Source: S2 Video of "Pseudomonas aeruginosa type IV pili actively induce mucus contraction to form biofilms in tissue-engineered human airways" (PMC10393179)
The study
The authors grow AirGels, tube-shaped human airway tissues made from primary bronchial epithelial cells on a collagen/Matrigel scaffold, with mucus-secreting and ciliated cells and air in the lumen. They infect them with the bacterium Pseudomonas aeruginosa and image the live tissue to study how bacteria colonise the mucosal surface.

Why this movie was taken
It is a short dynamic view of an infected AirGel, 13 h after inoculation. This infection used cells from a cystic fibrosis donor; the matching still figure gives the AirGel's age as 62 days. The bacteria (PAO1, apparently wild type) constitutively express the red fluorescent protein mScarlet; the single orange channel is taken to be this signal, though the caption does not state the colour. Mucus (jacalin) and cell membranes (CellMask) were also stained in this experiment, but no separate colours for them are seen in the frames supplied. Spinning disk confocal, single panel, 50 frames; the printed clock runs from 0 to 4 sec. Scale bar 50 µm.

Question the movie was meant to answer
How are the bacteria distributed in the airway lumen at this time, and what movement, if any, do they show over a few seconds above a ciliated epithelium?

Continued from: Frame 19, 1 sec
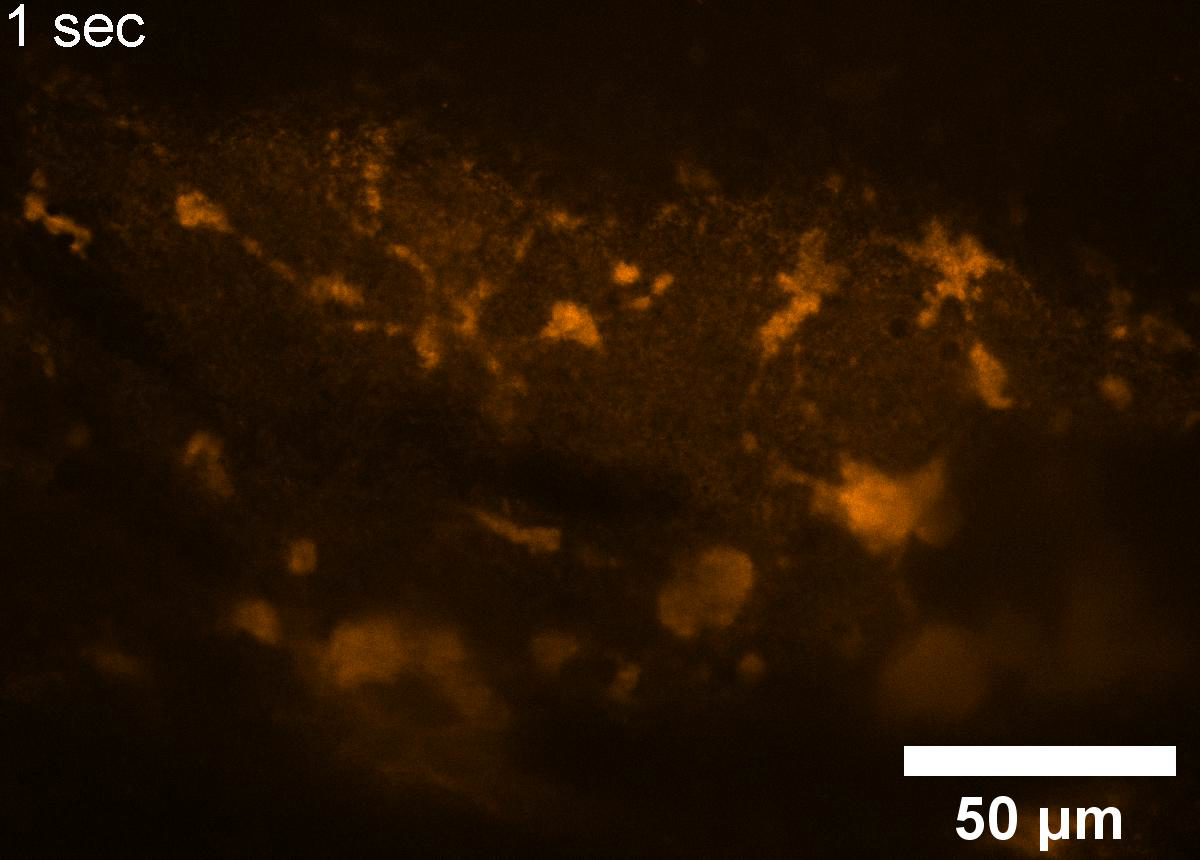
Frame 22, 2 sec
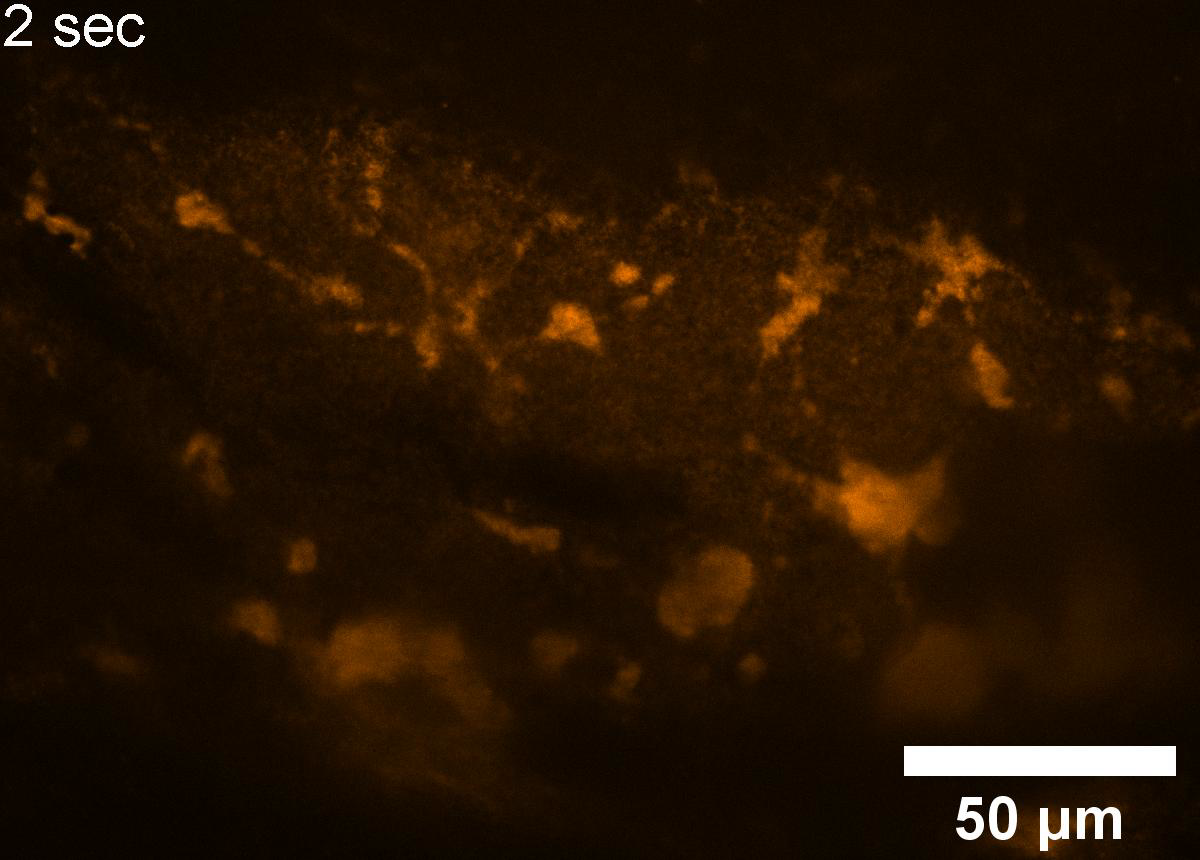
The bacterial communities stay trapped for another 0.3 s. About two seconds in, the triangular cluster, the three small groups beside it and the elongated cluster still keep their spacing, with no net clearance along the airway.

The chain is still being shaken. Its rounded cluster swings by about 0.45 µm, reaching its far position 0.3 s after the previous one and then returning. The regular repeat over two seconds makes ciliary beating the likely cause, coupling into mucus that gives slightly but does not let go. So the cilia near the chain are probably active, and tethering rather than ciliary arrest would explain the lack of transport there.

The faint strand joining the small body to the angular mass, and the thread above it, are both still present, without either end moving. One dark spot disappears while the other remains, so these bodies are transient occupants of the suspension.

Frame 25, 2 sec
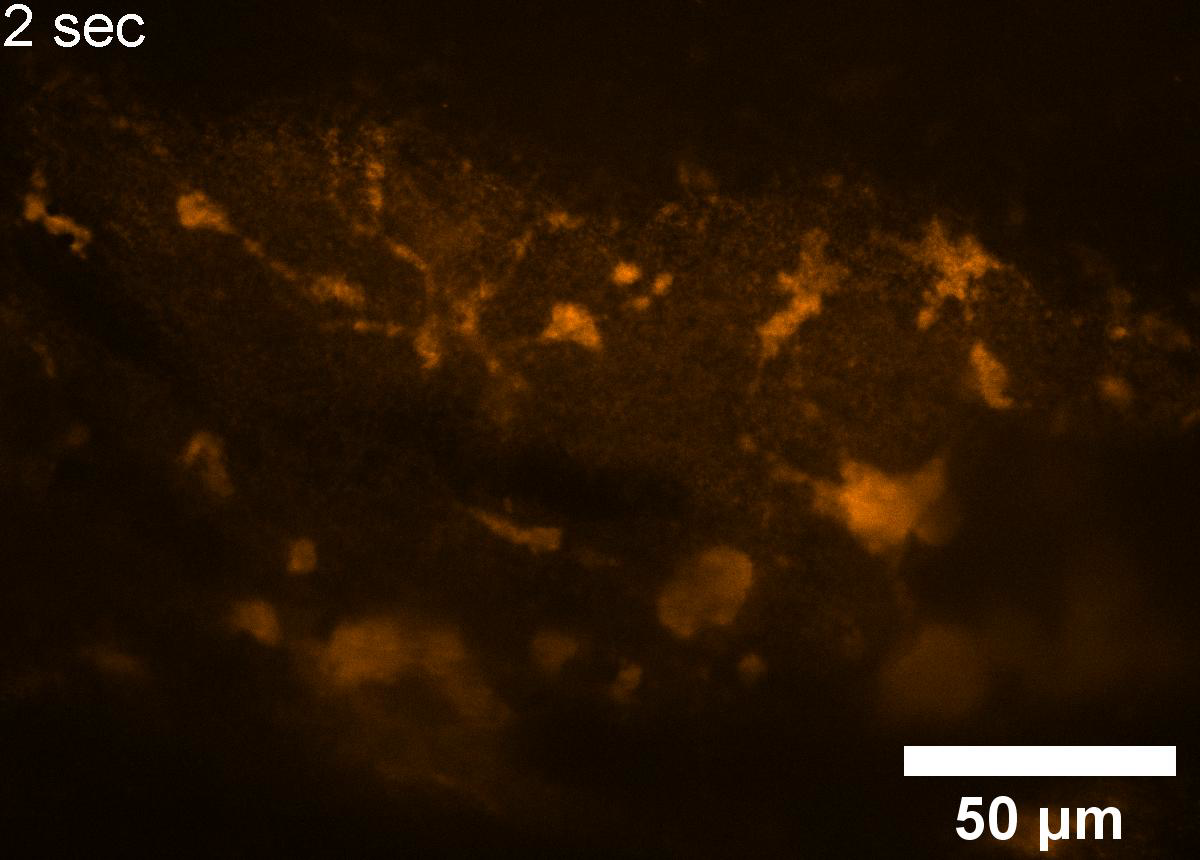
The bacterial communities remain trapped for another 0.3 s, midway through the recording. The triangular cluster, its three small neighbours and the elongated cluster hold their spacing to within about 0.3 µm, while the rounded cluster of the chain swings again by about 0.4 µm and returns.

The triangular cluster's faint tail toward the converging branches is present, as it has been from the start, and neither end moves. It is probably a sparsely populated mucus strand tying this cluster to the same tethered network as the chain, which would help explain why they stay put together.

The suspension is not tethered. Over the recording so far, the haze between the angular mass and the converging branches has drifted past the fixed clusters at a few µm per second, toward the branches, whereas nearer the outer edge it reshuffles without a net direction. A thin fluid layer flowing slowly through or over a held network would do this. The remaining dark spot fades from view.

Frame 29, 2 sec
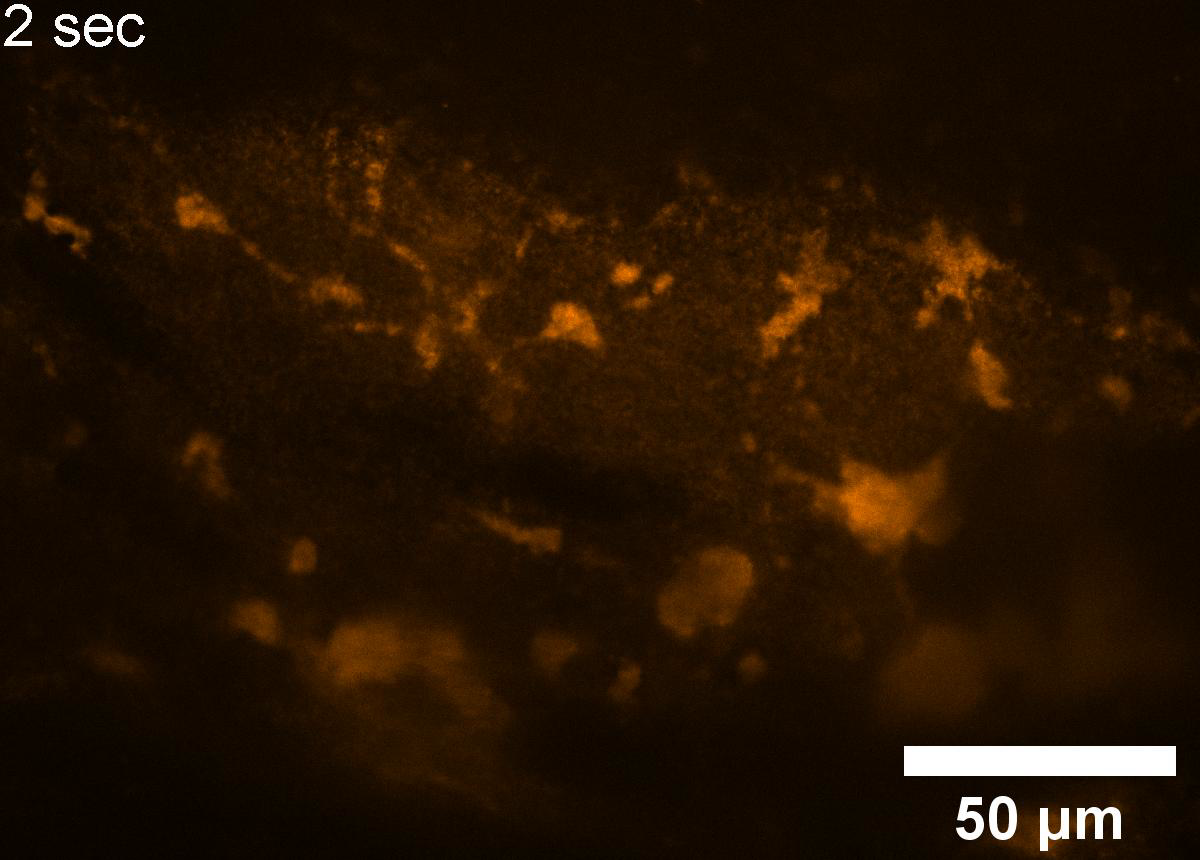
The bacterial communities remain trapped for another 0.4 s. The triangular cluster, the elongated cluster and the angular mass keep their spacing, so about four more strokes at a typical ciliary beat rate would have produced no net clearance. The rounded cluster of the chain makes one more small excursion, of about 0.25 µm, on the same 0.3–0.4 s rhythm.

The faint tail from the triangular cluster weakens to about half its contrast, without either end moving or recoiling. It has therefore probably not snapped; a slight shift in depth, or fewer loose bacteria passing over it, would suffice. The oblique strand above the branches keeps its lower part, and the links under the elongated cluster and at the angular mass persist. The network is being shaken, not remodelled, while the loose bacteria around it keep exchanging.

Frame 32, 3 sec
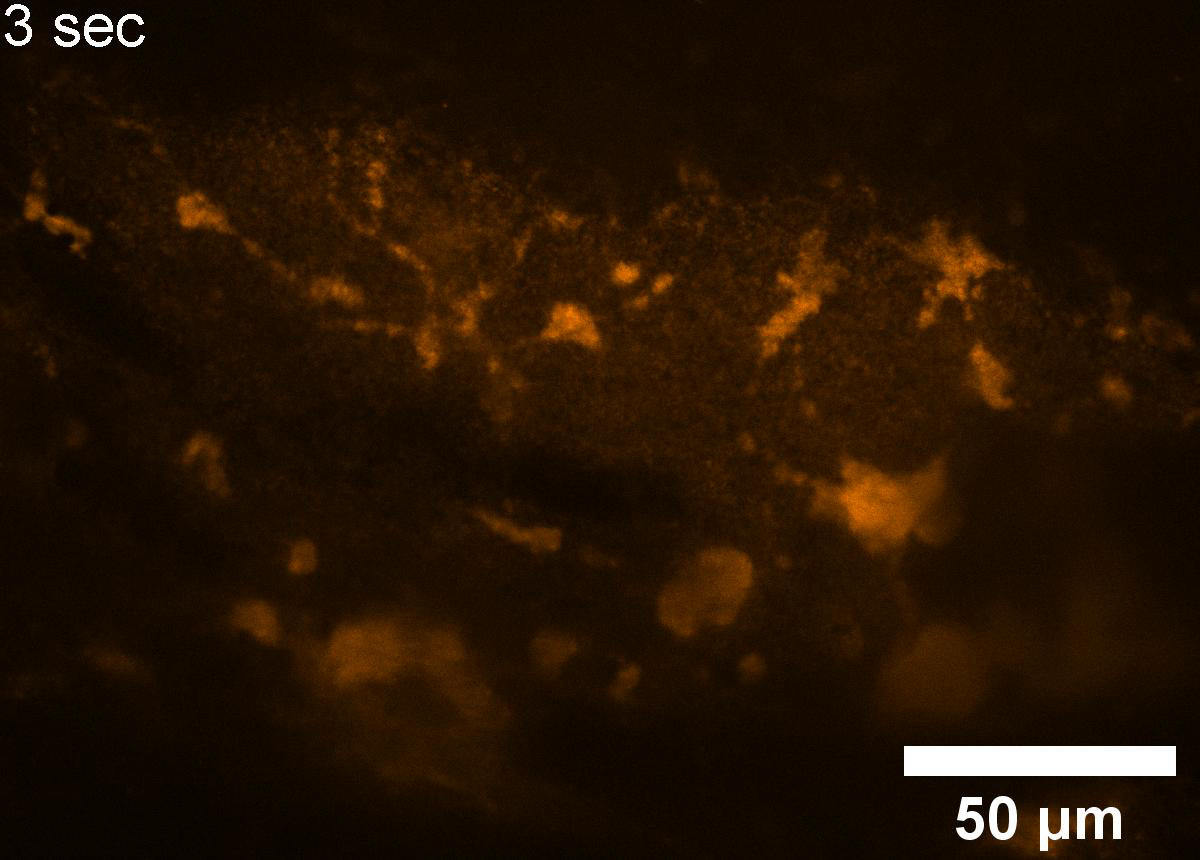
The bacterial communities remain trapped for another 0.3 s, just past three seconds in, but the chain receives one of its stronger tugs. Its rounded cluster moves by about 0.6 µm within a single frame interval and returns, while the angular mass stays within 0.04 µm. A tether that stretches and recovers so quickly behaves elastically. In cystic fibrosis pigs, elastic mucus strands likewise pull transported particles back (PMC9060506), though over far greater distances.

The beaded column at the outer edge of the colonised area also vibrates, near the same apparent rhythm as the chain. The curved link from the neighbouring beads toward the oblique strand stays visible, so the beads probably belong to a strand network shaken by the same or neighbouring cilia. Bacteria lining grooves between epithelial cells could look similar, but would less readily swing like this. The triangular cluster's tail stays faint.

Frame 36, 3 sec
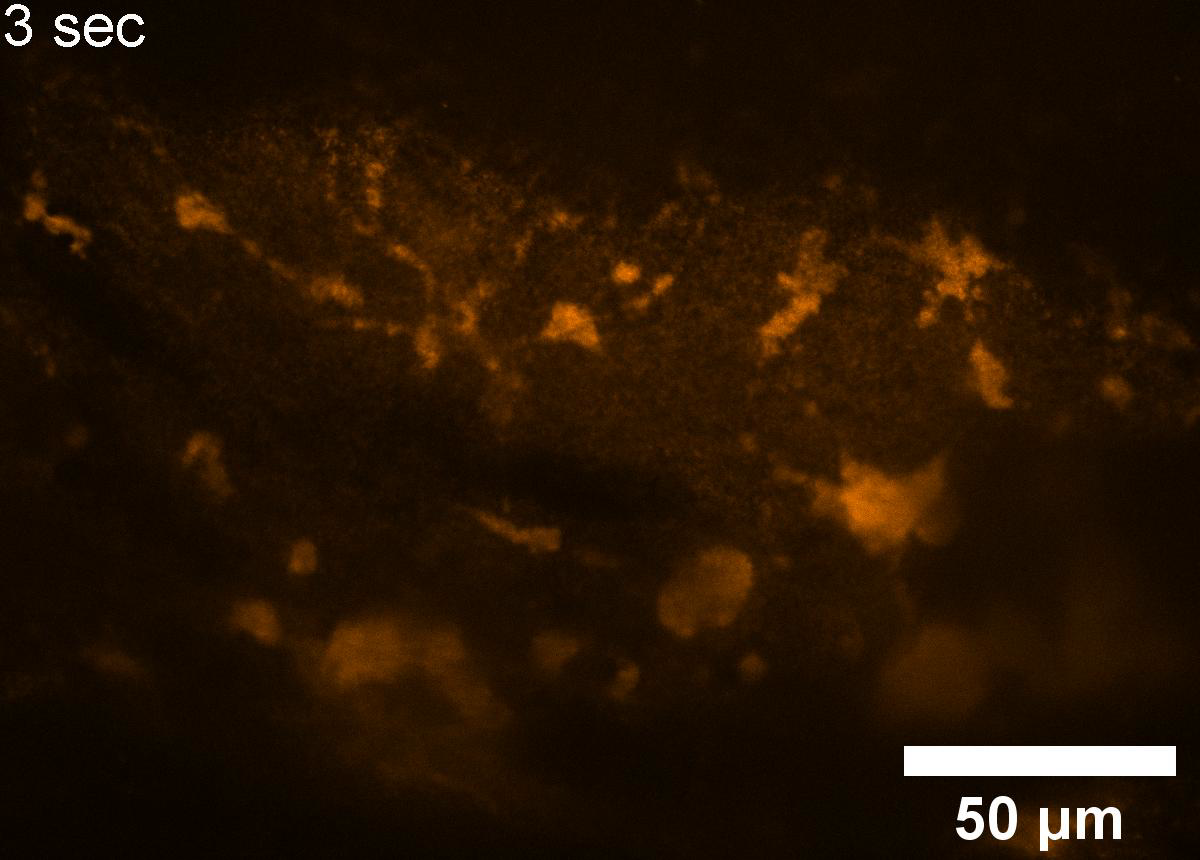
The bacterial communities remain trapped for another 0.4 s. The triangular cluster and the angular mass keep their spacing, so there is still no measurable clearance, although this interval would allow about four strokes at a typical ciliary beat rate. The chain is pushed out once more, by about 0.45 µm, and comes back.

The curved link between the outer beads and the oblique strand stays visible, and the triangular cluster's tail recovers slightly from its faintest point. Neither link recoils, and the clusters they seem to join do not part, so there is no sign that a loaded fibre has snapped. Repeated pulling without damage fits an elastic, well-anchored mucus strand. The haze of loose bacteria is completely renewed over the same interval, so the held and mobile populations still coexist.

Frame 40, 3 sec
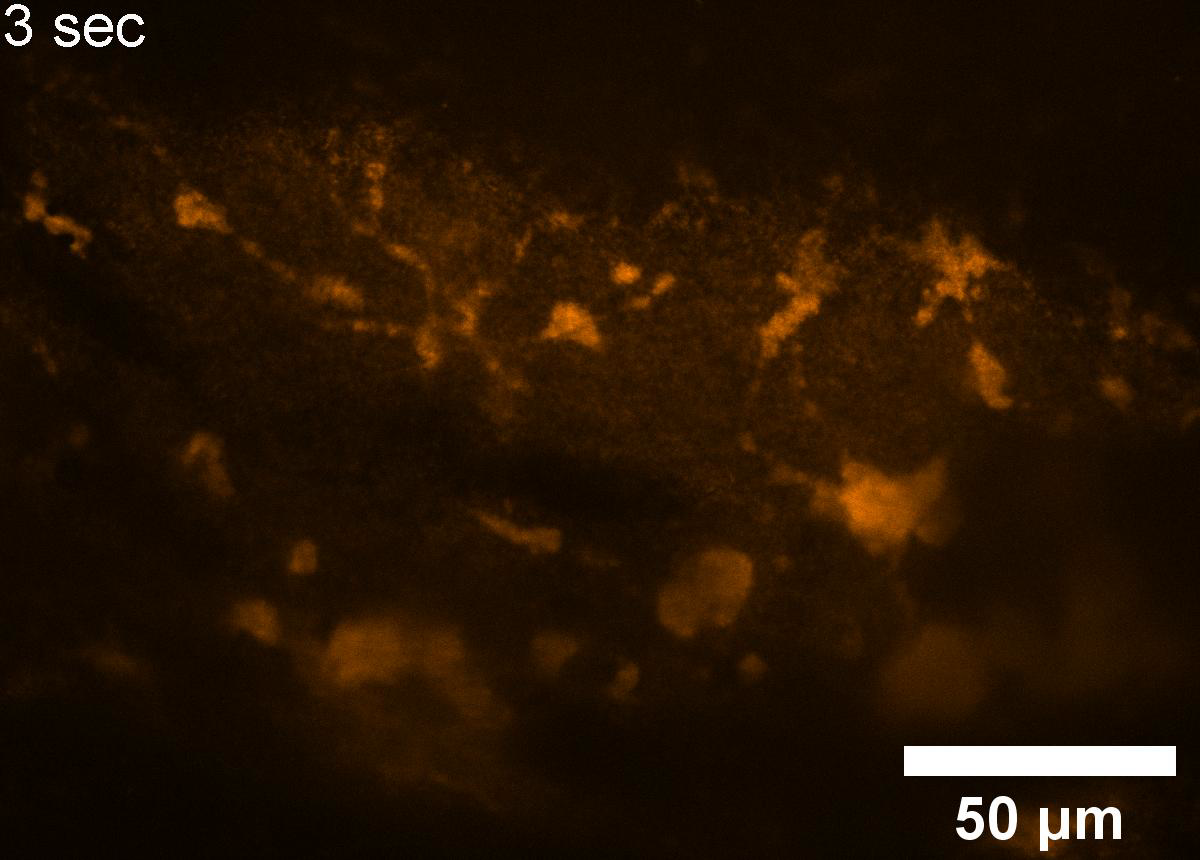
The bacterial communities remain trapped for another 0.4 s, while cilia probably keep pulling on the chain: its rounded cluster swings out and back over almost 0.6 µm. None of the clusters makes lasting progress.

The thin links stay in place, but each varies on its own. Beneath the elongated cluster, the thread leading to the small body near the angular mass holds steady and its neighbour brightens a little, while the triangular cluster's tail brightens and then fades again. A shift of the whole layer through focus should change them together, so it is an unlikely cause. Loose bacteria passing over sparsely colonised strands explain this better, since plain haze varies by a similar amount. Nothing suggests that bacteria are being gathered or strands drawn out. Mucus fibres or grooves between epithelial cells could both hold bacteria in such lines.

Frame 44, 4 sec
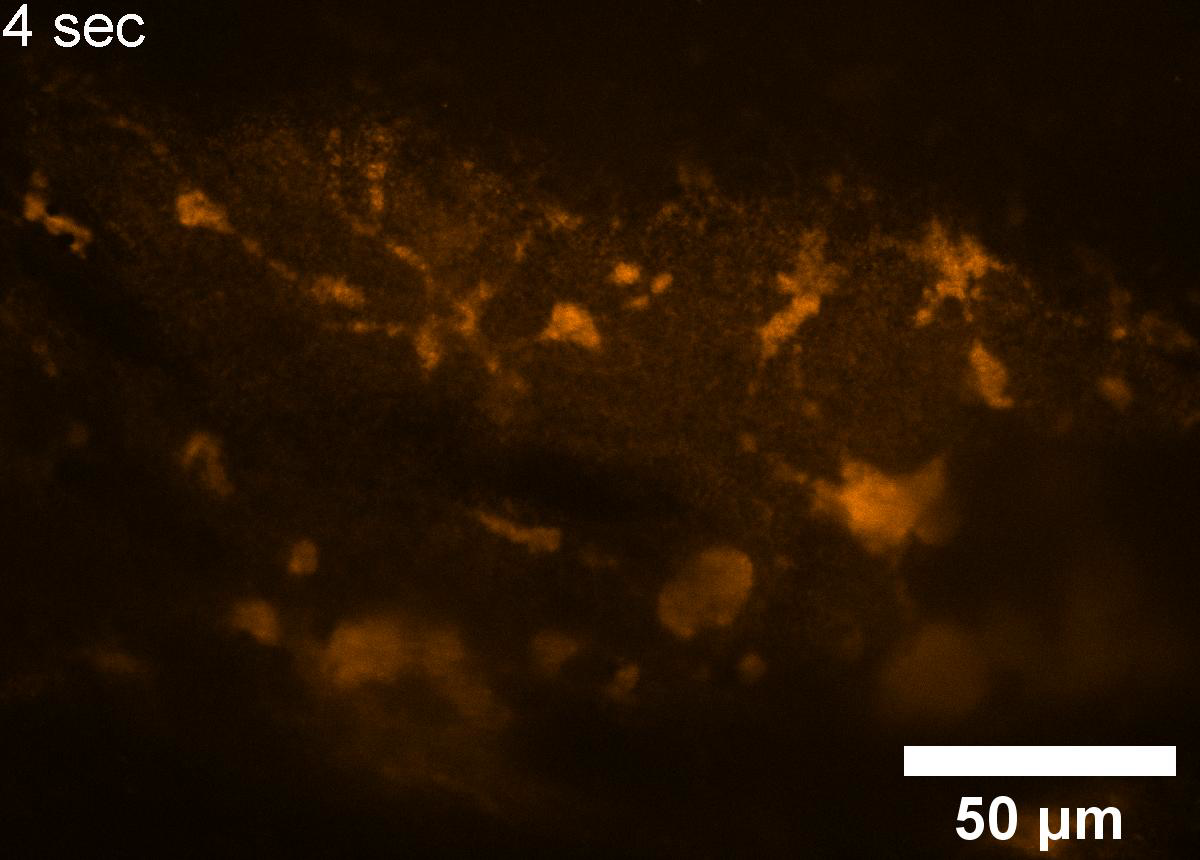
The bacterial communities remain trapped for another 0.4 s. The triangular cluster and the angular mass keep their spacing to within about 0.15 µm, so more than four seconds pass with no clearance along the airway.

The shaking is local rather than shared by the whole tissue. The chain swings again by about 0.6 µm, while the slender body beyond the haze moves by about 0.2 µm at a slightly faster apparent rhythm of its own, and the angular mass does not move. Stage vibration or focus drift would move everything together. Separate patches of beating cilia, each with its own rate and not all coupled to the material above, would probably produce this mosaic. The angular mass may be too large, too firmly fixed or too far from active cilia to respond.

The sparse links remain in place; the triangular cluster's tail is a little clearer. The loose bacteria continue to exchange within 0.2 s.

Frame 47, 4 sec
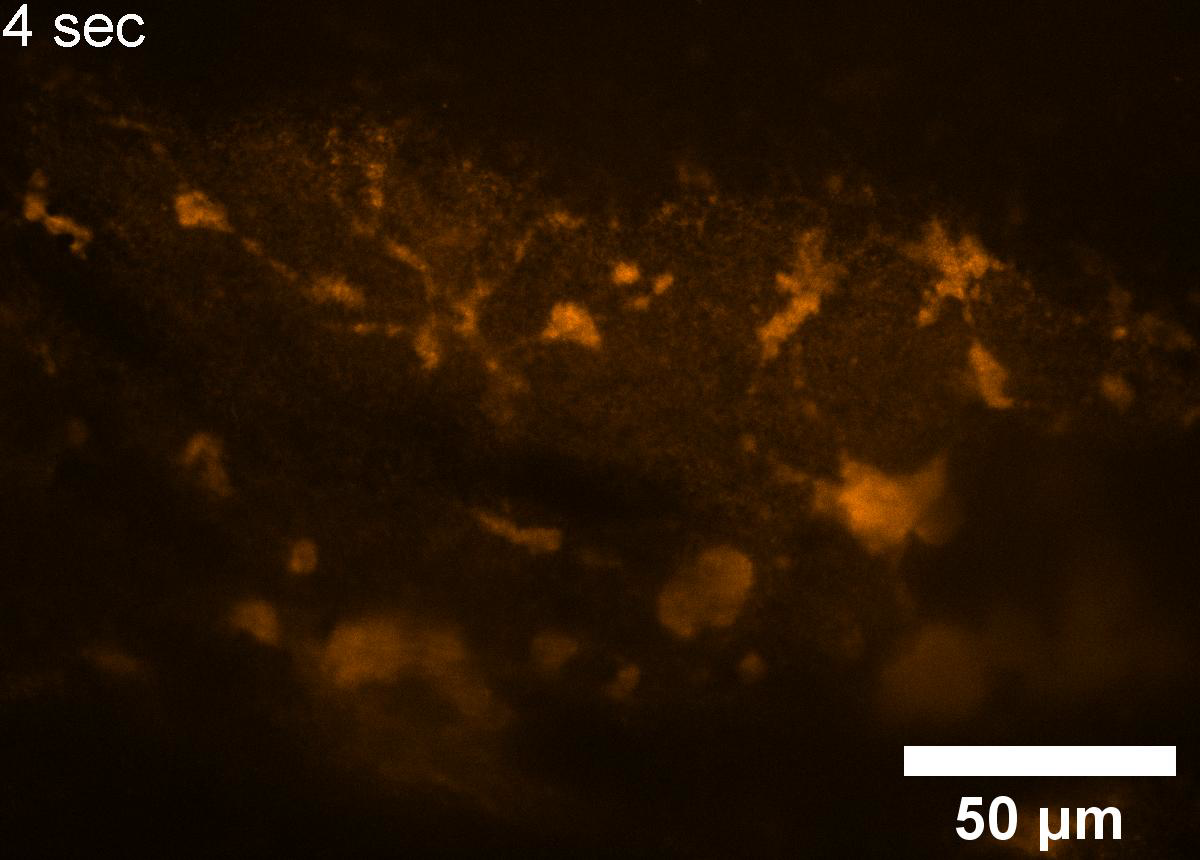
The bacterial communities remain trapped for another 0.3 s. The elongated cluster, the triangular cluster with its three small neighbours, and the angular mass keep their outlines and spacing, so about 4.6 s have passed without measurable clearance along the airway. Such lasting retention fits bacteria held in a tethered, cohesive mucus gel or attached to the epithelium. The chain's continued swing, nearly 0.5 µm out and back, favours an elastic gel for that part of the network, though mucus is not visible.

The strand between the branched cluster and the one below stays visible, while the triangular cluster's tail fades again. The clusters at either end do not shift, giving no sign of pulling or contraction between them. Loose bacteria keep moving through the haze, but at this frame rate they lose their identity between frames, so their paths cannot be drawn.

